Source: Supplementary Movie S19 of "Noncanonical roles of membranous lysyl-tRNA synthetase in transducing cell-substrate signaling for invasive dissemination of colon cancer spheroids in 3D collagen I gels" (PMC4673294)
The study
The authors embed spheroids of human colon cancer cells with different KRS levels in 3D collagen I gels, film them, and test how KRS and adhesion signalling affect cell behaviour.

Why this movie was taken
It belongs to a set testing the kinase FAK. HCT116 cells of clone shKRS2-1 (KRS stably knocked down) were transduced for 12 h with adenovirus, here probably the Ad-HA control, then embedded in 2 mg/ml collagen I. Filming began about 3 h after embedding. Single panel, greyscale, with no fluorescent marker described. The printed clock runs from 00:00 to 001:05:59, read as day:hour:minute, so about 30 h; the supplement's stated timing (every minute for 30 min) does not match it. Scale bar 40 µm.

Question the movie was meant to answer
How do the spheroids and the cells at their edges behave over time in the collagen gel under this condition?

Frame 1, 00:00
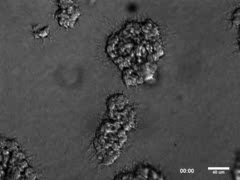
These HCT116 colon cancer cells are held together as spheroids, in a collagen I gel they can grip and pull. In epithelial cancer cells generally, cadherin junctions favour cohesion, while integrins bind collagen and signal through FAK and Src to drive adhesion turnover, actin protrusion and traction. Invasion depends on the balance between the two. KRS normally charges tRNA with lysine, but a pool at the membrane has been linked to laminin receptor and integrin signalling. With KRS knocked down, that input to FAK should be weak, and if this is the Ad-HA control, nothing replaces it. The test is whether edge cells leave the spheroid or stay attached.

About 3 h after embedding, the spheroids are cohesive but already engaging the matrix. Cells are packed into lobed masses, the largest roughly 100–120 µm across, and no edge cell extends a broad leading process or streams outward. Fine spikes radiate from most margins, probably filopodia probing the collagen, although without labels some could be retraction fibres or pulled collagen fibrils. A small, separate spiky cell or cell group lies beside one cluster; it may simply have been embedded alone. The two central spheroids are separated by a narrow strip of gel, so any later contact or merging should be easy to see.

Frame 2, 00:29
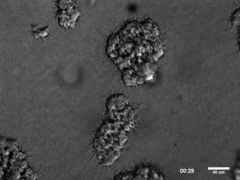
Over this half hour the spheroids stay cohesive while their edge cells keep reworking their fine protrusions. In the lower central spheroid, spikes become more prominent at the notch beside the rounded end lobe. On the facing lobe of its neighbour, a thin trailing point shortens. Protrusions that change within 29 minutes fit actin-driven filopodia better than passively pulled collagen fibrils, although some spikes persist and two time points cannot show how quickly they turn over.

This probing has not become invasion: no edge cell broadens into a leading process or detaches, and the gel strip between the central spheroids is essentially unchanged. The small spheroid near the isolated spiky cell draws its outer margin in by a few micrometres, probably through local cortical contraction or cell rearrangement. Cell–cell cohesion seems to outweigh traction so far, as expected if FAK input is weak, but half an hour is too short to test that.

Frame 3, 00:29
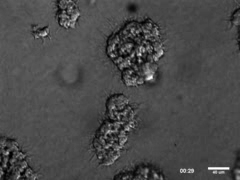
The spheroids show no new behaviour here. The clock still reads 00:29, and every visible spike, lobe and margin matches the previous frame, including the fine protrusions at the notch of the lower central spheroid. Filopodia commonly extend and retract over seconds to minutes, and these edges had been remodelling over the preceding half hour, so an exact match most likely means a held or repeated image rather than cells that have stopped probing the collagen.

This pair therefore says nothing more about protrusion turnover, cohesion or the effect of weak FAK input. The state remains that of intact spheroids with spiky edges and an open gel strip between the central pair. The pause at 00:29 would also fit the end of a 30-minute, one-frame-per-minute series, so later frames may be sampled on a different timescale.

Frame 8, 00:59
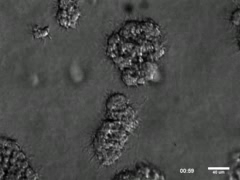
The lower central spheroid keeps its hold on the collagen while its cells stay joined. A faint, thin line now reaches well beyond its margin beside the earlier spiky notch. This could be a long filopodium, or a collagen fibril pulled taut by edge-cell traction; without actin or collagen labels the two cannot be separated.

The flank below this line looks about 5 µm fuller and the clefts between the lobes look darker, but the focal plane has clearly changed: out-of-focus bodies in the gel take on a new shape, another one appears, and the blurred lobe on the neighbouring spheroid changes with them. A different optical section through the same lobed mass would produce the same bulge, so I would not read it as cells spreading or as junction remodelling. No edge cell has detached or formed a broad leading process, and the gel strip between the pair stays open, about 15 µm wide. At one hour, matrix engagement persists without dissemination, still consistent with weak FAK input but not proof of it.

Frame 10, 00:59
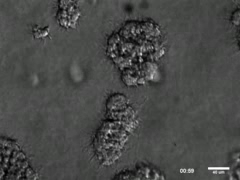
The spheroids again show no new behaviour: the clock stays at 00:59, and the faint line reaching beyond the lower central spheroid, its bulged flank and the gel strip facing its neighbour are all unchanged. Living filopodia would be unlikely to match this exactly, so this is a held image, not a pause in probing or traction.

The repeat corrects my suggestion that the hold at 00:29 might mark the end of a one-frame-per-minute series: the holds at 00:29 and 00:59 fit one image about every 30 minutes, each shown for several video frames. That interval suits slow processes such as spheroid reshaping, fusion or cells leaving the edge. It is too coarse to follow individual filopodia, which commonly turn over within minutes, so the protrusion changes noted earlier show remodelling but not its rate, and weak FAK input cannot be judged from them.

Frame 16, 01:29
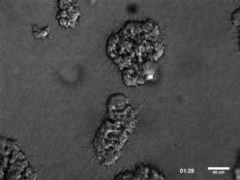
The cells of the lower central spheroid stay joined, and the spheroid keeps essentially the shape it had in the first half hour. Its flank facing open gel no longer looks fuller, and the blurred bodies in the gel have also returned to their earlier appearance, so the bulge at 00:59 came mainly from a different focal plane, not from cells spreading and then compacting. The dark cleft beneath the end lobe is now mainly a notch on the opposite side, which could be cells closing up locally or the same change of focus.

The faint line beyond that flank persists with much the same direction through this change of focus, so it is a real structure in the gel. Its persistence slightly favours a taut collagen fibril over a short-lived filopodium, though a stable protrusion remains possible. The separate spiky cell or group also stays put, so even without a large spheroid holding it, it shows no net migration. The gel strip between the central pair remains open, and no cell has left either margin.

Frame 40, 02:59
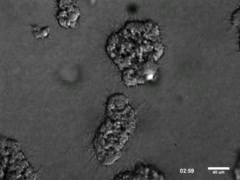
The spheroids stay cohesive and in place for another ninety minutes, so what movement there is occurs mostly among cells inside them. In the lower central spheroid, the dark notch below the rounded end lobe fades step by step at steady focus while the outer contour hardly shifts. Neighbouring cells are probably closing this gap as cadherin contacts and cortical tension draw them together, a local sealing without shrinkage of the whole. A small rounded bump at the top of the larger spheroid also flattens into its margin, consistent with an edge cell being drawn in rather than leaving.

The long, faint line keeps its position and direction across successive half-hourly images, though it looks weaker by 02:59. That persistence further favours a collagen fibril under tension, with a stable protrusion still possible. Short spikes remain, yet the gel strip stays open and even the separate spiky group does not migrate. About six hours after embedding, matrix contact has not become invasion, as weak FAK input would predict.

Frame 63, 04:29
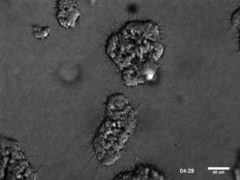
The spheroids have settled into a steady state in which they hold the collagen and keep their shape, while their cells shift inside. Over ninety minutes the central pair's outlines barely move. In the middle of the lower spheroid, however, a row of small, high-contrast spots sharpens by 03:59 and persists at 04:29. A lobe on the flank of the larger spheroid also becomes more sharply outlined. Neighbouring cells are probably rounding or sliding past one another, with vesicles or small gaps as other sources of the spots; slight refocusing could add to both changes.

The sealing of the notch in the lower spheroid does not spread into a wider compaction. The faint line beyond that spheroid is still there, so its apparent weakening was not a steady loss, and a tensed collagen fibril remains plausible. Spikes still fringe the margins, and a thin process is visible at the lower spheroid's far end, but no cell leaves, the gel strip stays open, and the separate spiky group stays put. Cohesion still prevails at roughly 7.5 hours after embedding.

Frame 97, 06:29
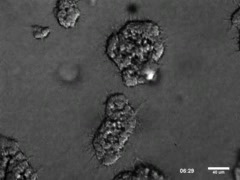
The spheroids keep their cells together while their edges continue to hold the collagen, and the lower central spheroid's hold may be tightening at one spot. The faint line beyond its flank becomes clearer by 05:29 and stays so through 06:29, now traceable for roughly 35 µm into the gel along the same direction. Edge cells pulling through integrins could be tensing or bundling a collagen fibril there, but a thickening, stable protrusion would look similar.

Elsewhere the finer contacts are being lost. The separate spiky group has lost most of its long spikes on the side toward the small spheroid and along its lower edge, and its notched upper edge is shallower, so its cells are probably retracting filopodia while staying in place. The small spheroid beside it also has fewer spikes at its outer margin, where a thin flap now shows.

Inside the central pair, the small, high-contrast spots shift and partly soften while the outlines barely move. At about 9.5 hours after embedding, no cell has left either central spheroid and the strip between them remains open: traction without dissemination, which is compatible with weak FAK input but does not demonstrate it.

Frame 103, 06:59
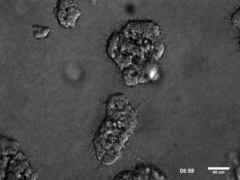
The central spheroids stay cohesive and anchored over this half hour, with little net reshaping. Their outlines and the open gel strip between them hardly change. The line from the lower spheroid keeps its length and direction, so that contact with the matrix is stable, but there is no clear sign of the further tightening I suggested. Some longer spikes around both spheroids are shorter or harder to see, while others persist; because the focal plane also shifts at this step, filopodial turnover is possible but not shown.

The bright, rounded body on the larger spheroid's lower flank appears about 5 µm farther out. It could be a rounded cell sitting above or below the focal plane, but a blurred body in the gel shifts similarly, so focus or optics explain the move better, and I would not call it a cell leaving. The separate spiky group changes little and does not migrate.

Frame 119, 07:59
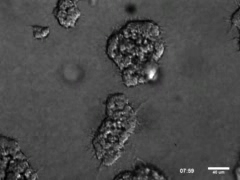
The spheroids keep probing the collagen without releasing cells, and the lower central spheroid strengthens a second long contact. At its far end, away from its neighbour, a thin process that has been faintly visible for several hours becomes darker and continuous with the margin, and by 07:59 reaches roughly 20 µm into the gel. The adjoining end lobe also looks more indented. Edge cells may be thickening a long protrusion there, or pulling a collagen fibril taut while the lobe draws in; slight refocusing could add contrast. The separate group also shows a longer spike at one corner without moving.

The boundary between the lower spheroid's other end lobe and its main body looks sharper, perhaps because cells are rounding against each other, though focus could contribute. The bright body on the larger spheroid shifts back toward it along with the blurred body in the gel, supporting an optical cause for its earlier outward shift. The original long line persists and the gel strip stays open.

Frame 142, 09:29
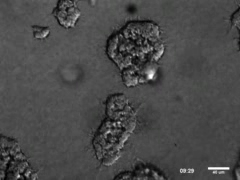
The lower central spheroid partly gives up one of its two long-range contacts with the gel while its cells stay joined. The outer part of the long-lived line on its flank fades, shortening it by roughly 10 µm by 09:29. Edge cells are probably retracting a long protrusion; a collagen fibril going slack as traction falls would look similar, and slight defocus could hide the faint tip. The process at its far end, in contrast, keeps nearly its full length and only looks slightly paler. The shortening weakens my suggestion of steadily tightening traction, but the release is local.

The seam between the lower spheroid's upper lobe and its body softens again, so its sharpening was not lasting separation. In the small spheroid near the isolated group, cell outlines become more distinct, and the thin flap at its outer corner now ends in a point, probably an edge cell extending a protrusion toward open gel. Short spikes persist, but no cell leaves either central spheroid and the strip between them stays open about 12.5 hours after embedding.

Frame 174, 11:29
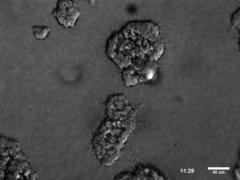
The spheroids hold their shape and position for two more hours while their cells keep shifting inside. In the larger spheroid the internal relief is rearranged: by 10:29 one cell-sized area left of centre is more clearly outlined, and by 11:29 the pattern around it has changed again, yet the outer contour barely moves. Neighbouring cells are probably exchanging positions or rounding within an intact cortex of edge cells, though slight refocusing could add to this.

The separate group continues to smooth its outline. Its upper edge, still slightly dipped at 09:59, is nearly straight by 10:29 and stays so, while its outer corner has drawn in by a few micrometres and its corner spikes are shorter. Its cells have probably retracted protrusions and filled the gap between two anchored corners, without travelling.

The lower spheroid's flank line persists, with its outer tip fainter, and its far-end process is still there, so the partial retreat has not become full release. At about 14.5 hours after embedding the gel strip is still open and no edge cell has left, so probing and internal motility continue without invasion.

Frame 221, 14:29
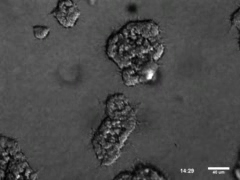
The spheroids remain cohesive and anchored while their edge cells shift where they probe the collagen. In the lower central spheroid, the long-lived flank line becomes somewhat fainter from about 12:59 but still extends roughly 25 µm, and the process at the far end shortens to a stub by 13:29-14:29. Fine spikes just below the line and on the opposite side of the end lobe stay visible or become clearer. Edge cells are probably retracting some filopodia and extending others; slackening collagen or slight defocus could also weaken the long contacts. Several other margins, such as that of the large spheroid at the field's edge below them, now carry fewer fine spikes than at the start, so the fringe as a whole is thinning.

The small spheroid beside the isolated group draws its flap out into a sharper, longer point at its outer corner, but its cell body has not followed. The isolated group's upper edge remains nearly straight, so its cells have kept the gap between its corners filled.

Cells inside the larger spheroid keep rearranging within a nearly fixed outline. About 17.5 hours after embedding, neither central spheroid has released a cell and the gel strip stays open.

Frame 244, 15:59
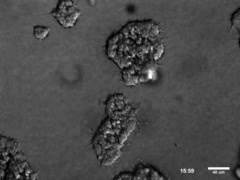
The spheroids keep rearranging internally while their edges stay anchored, most visibly in the lower central spheroid's end lobe facing its neighbour. Above the dark seam that has long marked the base of this lobe, a cell-sized, rounded profile stands out by 15:59, with the lobe's contour almost unchanged. A cell there is probably rounding up or sliding against its neighbours beneath a cohesive edge. Rounding before division would look similar, but no division is visible, and part of the sharpening may come from better image quality late in this interval.

The small spheroid near the isolated group keeps its pointed corner process, now longer and thinner, with a faint line beginning to continue from its tip into the gel by 15:59. It has lasted across successive images, so it is a maintained contact with the collagen, yet the cell body still has not followed. The isolated group keeps its nearly straight upper edge, with its outer corner slightly drawn in, and does not migrate. Remnants of the lower spheroid's flank line persist. About 19 hours after embedding, neither central spheroid has released a cell and the gel strip remains open.

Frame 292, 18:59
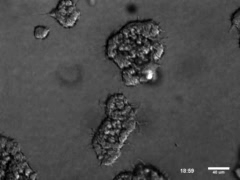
The small spheroid near the isolated group now makes the strongest matrix contact in the field. Its pointed corner broadens into a cone over successive images, and by 18:59 a thin line runs about 20 µm from the cone's tip into the gel, so that cone and line together reach roughly 35 µm from the spheroid. An edge cell is probably polarising and pulling through integrin adhesions, with the line either a long protrusion or a collagen fibril under tension. Some cell body may now be entering the cone, but nothing has detached, so this is at most an early step towards invasion.

The isolated group does the opposite: it loses its sharp outer corner and rounds up late in the interval, probably as adhesions release and cortical tension dominates. The new line passes beside it rather than towards it.

In the lower central spheroid, the flank spikes become clearer again, so their earlier fading was reversible. The rounded profile in its end lobe persists for three hours without dividing, which weakens the mitotic reading. Both central spheroids remain intact and separate.

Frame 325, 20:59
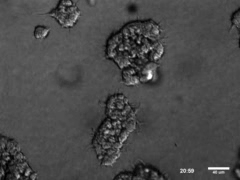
The small spheroid near the isolated group keeps its grip on the collagen but does not turn it into invasion. Its line stays aligned with the pointed corner and by 20:59 is stronger, and if anything slightly longer. An edge cell is probably maintaining or increasing traction on a fibril, or stabilising a protrusion. The cone has not broadened further and no cell body has moved out along the line, so the early step I suggested has stalled for now.

The isolated group stays compact and in place, with one short corner still pointed, so its rounding was not complete release.

In the larger spheroid, a rounded profile beside the bright body and the flank lobe above it become better outlined. Cells there may be rounding against their neighbours, though refocusing could contribute. The rounded profile in the lower spheroid's end lobe persists undivided. About 24 hours after embedding, both central spheroids remain intact and separate.

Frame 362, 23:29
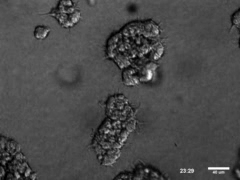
The small spheroid near the isolated group reorganises its cell contacts while keeping its hold on the collagen. From about 21:29 dark clefts open across its body, and by 23:29 rounded cells or cell clusters stand out where the surface had been more even. Cortical tension is probably rounding these cells as their contacts partly loosen or shift. Recent divisions or a small focus change could look similar, but no division is visible. The pointed corner and its line persist without any cell body advancing, so this rearrangement does not restart the stalled early step.

The isolated group keeps its one pointed corner, facing the small spheroid, at the same position while the rest of its outline stays compact, so it retains a local contact and its retraction has stopped.

In the lower central spheroid, the short spike on the end lobe's side away from the old flank line becomes clearer by 22:59 and remains, showing continued local probing. The rounded profile in that lobe grows less distinct, probably as that cell settles among its neighbours. About 26.5 hours after embedding, both central spheroids remain intact and separate.

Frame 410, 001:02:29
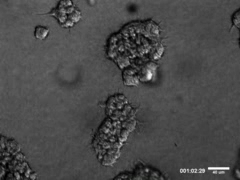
The cells in the larger spheroid's lobe nearest its neighbour now pull out against the collagen while staying attached. The lobe's rounded end becomes squarer from about 23:59 and has a nearly flat base with angular corners by 001:00:59, a shape that then holds. Edge cells are probably anchoring at those corners through integrin adhesions, with tension straightening the margin between them. On the lower spheroid's end lobe, the short spike on the side away from the old flank line broadens at its base into a small cone by about 001:01:29, probably another edge cell pulling on the collagen. In neither place does a cell body advance, and the gel strip stays about 15 µm wide.

The isolated group becomes somewhat more angular without travelling, so adhesions at its corners have probably tightened.

The small spheroid keeps its line into the gel as its coarse clusters resolve into several rounded cells, consistent with continued loosening of contacts, or a slight focus change. Similar rounded profiles replace the earlier pattern in the lower spheroid's end lobe. About 29.5 hours after embedding, edge tension still has not become dissemination.

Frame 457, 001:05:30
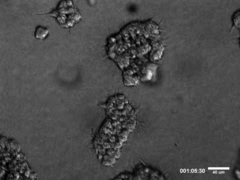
The cells keep changing shape and contacts within spheroids that remain anchored and whole. At the larger spheroid's edge away from the bright body, a compact, highly refractile spot appears by 001:03:29 and persists. It could be a rounded or dying cell, or a vesicle, and no division or extrusion is visible. The bright body itself becomes more angular by 001:05:30 while the blurred body in the gel stays the same, so it is probably an attached cell changing its tension or adhesions, not just an optical effect. The lobe facing the neighbour keeps its squared form, with slightly softer corners.

The small cone on the lower spheroid's end lobe is maintained and sharpens a little, but its cell body does not follow. The small spheroid keeps its line as a dark central cleft deepens, and its opposite corner draws into a second point with a straight margin beside it, so it is now probably under tension at both ends. The isolated group's pointed corner shortens slightly. About 32.5 hours after embedding, neither central spheroid has visibly released a cell and the gel strip remains open. That fits weak FAK input, but needs the active-FAK comparison.

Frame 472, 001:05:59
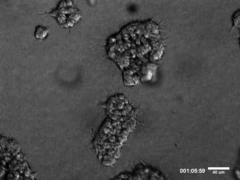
The spheroids end the movie still probing the collagen while their cells stay together. On the larger spheroid's flank, a spike roughly 10 µm long has faded by 001:05:59, while its neighbours persist. An edge cell has probably retracted a filopodium, though slackened collagen or slight defocus could look similar. Inside, small refractile profiles and dark gaps shift beneath an almost unchanged outline, consistent with continuing cell rearrangement or movement of cell contents.

The lower spheroid keeps its small cone and a fine spike reaching into the gel strip, but no cell body follows either. The small spheroid's line and the refractile spot at the larger spheroid's edge also persist, with no extrusion.

About 33 h after embedding, neither central spheroid has visibly released a cell and the strip is still open. The cells grip and deform locally without invading, as expected if weak FAK input limits dissemination; only the active-FAK and KRS-positive comparisons can assign that cause.

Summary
These HCT116 cells act as cohesive groups: cell–cell adhesion and cortical tension probably hold each spheroid together while edge cells probe and pull on collagen, presumably through integrins. At 00:00, fine spikes, probably filopodia, fringe most margins; on several margins this fringe thins over about the first 14 h, while a few long contacts persist. A line 35–40 µm long extends from the lower central spheroid by 01:29, persists at 07:59, loses about 10 µm by 09:29 and leaves a shorter remnant. It was either a stable protrusion or a tensed collagen fibril. A thin process at the same spheroid's far end lasts from about 03:00 to 13:00. The small spheroid draws a corner flap (09:29) into a point and then a cone, with a line about 20 µm beyond its tip by 18:59, and keeps both to the end without a cell body following. The isolated spiky cell or group loses most long spikes by 06:29 and rounds by 18:59, without migrating. Late in the movie, the larger spheroid's lobe facing its neighbour becomes squarer and the lower spheroid forms a small cone by 001:01:29. Cells rearrange internally, although focus shifts contribute, most clearly at 00:59 and 06:59. Both central outlines barely change through 001:05:59.

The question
The movie answers this partly. It shows clearly how the spheroids behave: over 30 h their edge cells form, keep and retract protrusions, but neither central spheroid visibly releases a cell, the larger one's footprint stays within about 5% of its starting value, and the gel strip stays open. The strongest engagement, the small spheroid's cone and line, stalls before the cell body advances. Two companion movies, by file order the KRS-positive parental spheroids with control virus and with R454 FAK, look very different: cells leave, and the first spheroid's footprint more than doubles by about 30 h. Staying together is therefore not simply how these cells behave in this gel. It cannot show why. Weak FAK input after KRS knockdown would fit, but the companions that by file order carry active or wild-type FAK in knockdown cells also release no cells, so FAK may not be the only limit, or its activity was not restored. These identities rest on file order alone, with one field each, and this movie's own identity as Ad-HA is only probable. Half-hourly imaging also misses fast filopodial turnover.

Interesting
1. The small spheroid maintains a cone and line for over 10 h without cell-body movement. Traction may be uncoupled from translocation, perhaps because adhesions do not turn over or neighbours hold the cell back. The stall is clear; its cause is a guess. Imaging actin, paxillin and collagen by reflection, with cadherin blockade, would test this.

2. The central spheroids hardly enlarge in outline over 30 h, and no division was identified. Proliferation could be low because KRS loss limits protein synthesis or because the gel confines them; growth in depth or balancing death is also possible. Confinement alone is less likely, because the presumed parental spheroids expand in the same kind of gel, although much of that expansion is spreading and dispersal. Confidence is high for the outline, low for the cause. EdU, a death marker, 3D volume and KRS rescue would test it.

3. Fine spikes are lost early and widely, including from the isolated group by 06:29, hours before the small spheroid builds its long contact. Edge cells may exchange many short probes for a few stable grips as the gel and adhesions mature, or lose probing activity as adhesion signalling falls. The thinning is moderately certain, its cause a guess. Minute-scale actin imaging in KRS-positive and knockdown spheroids, with collagen reflection and viability staining, would test it.

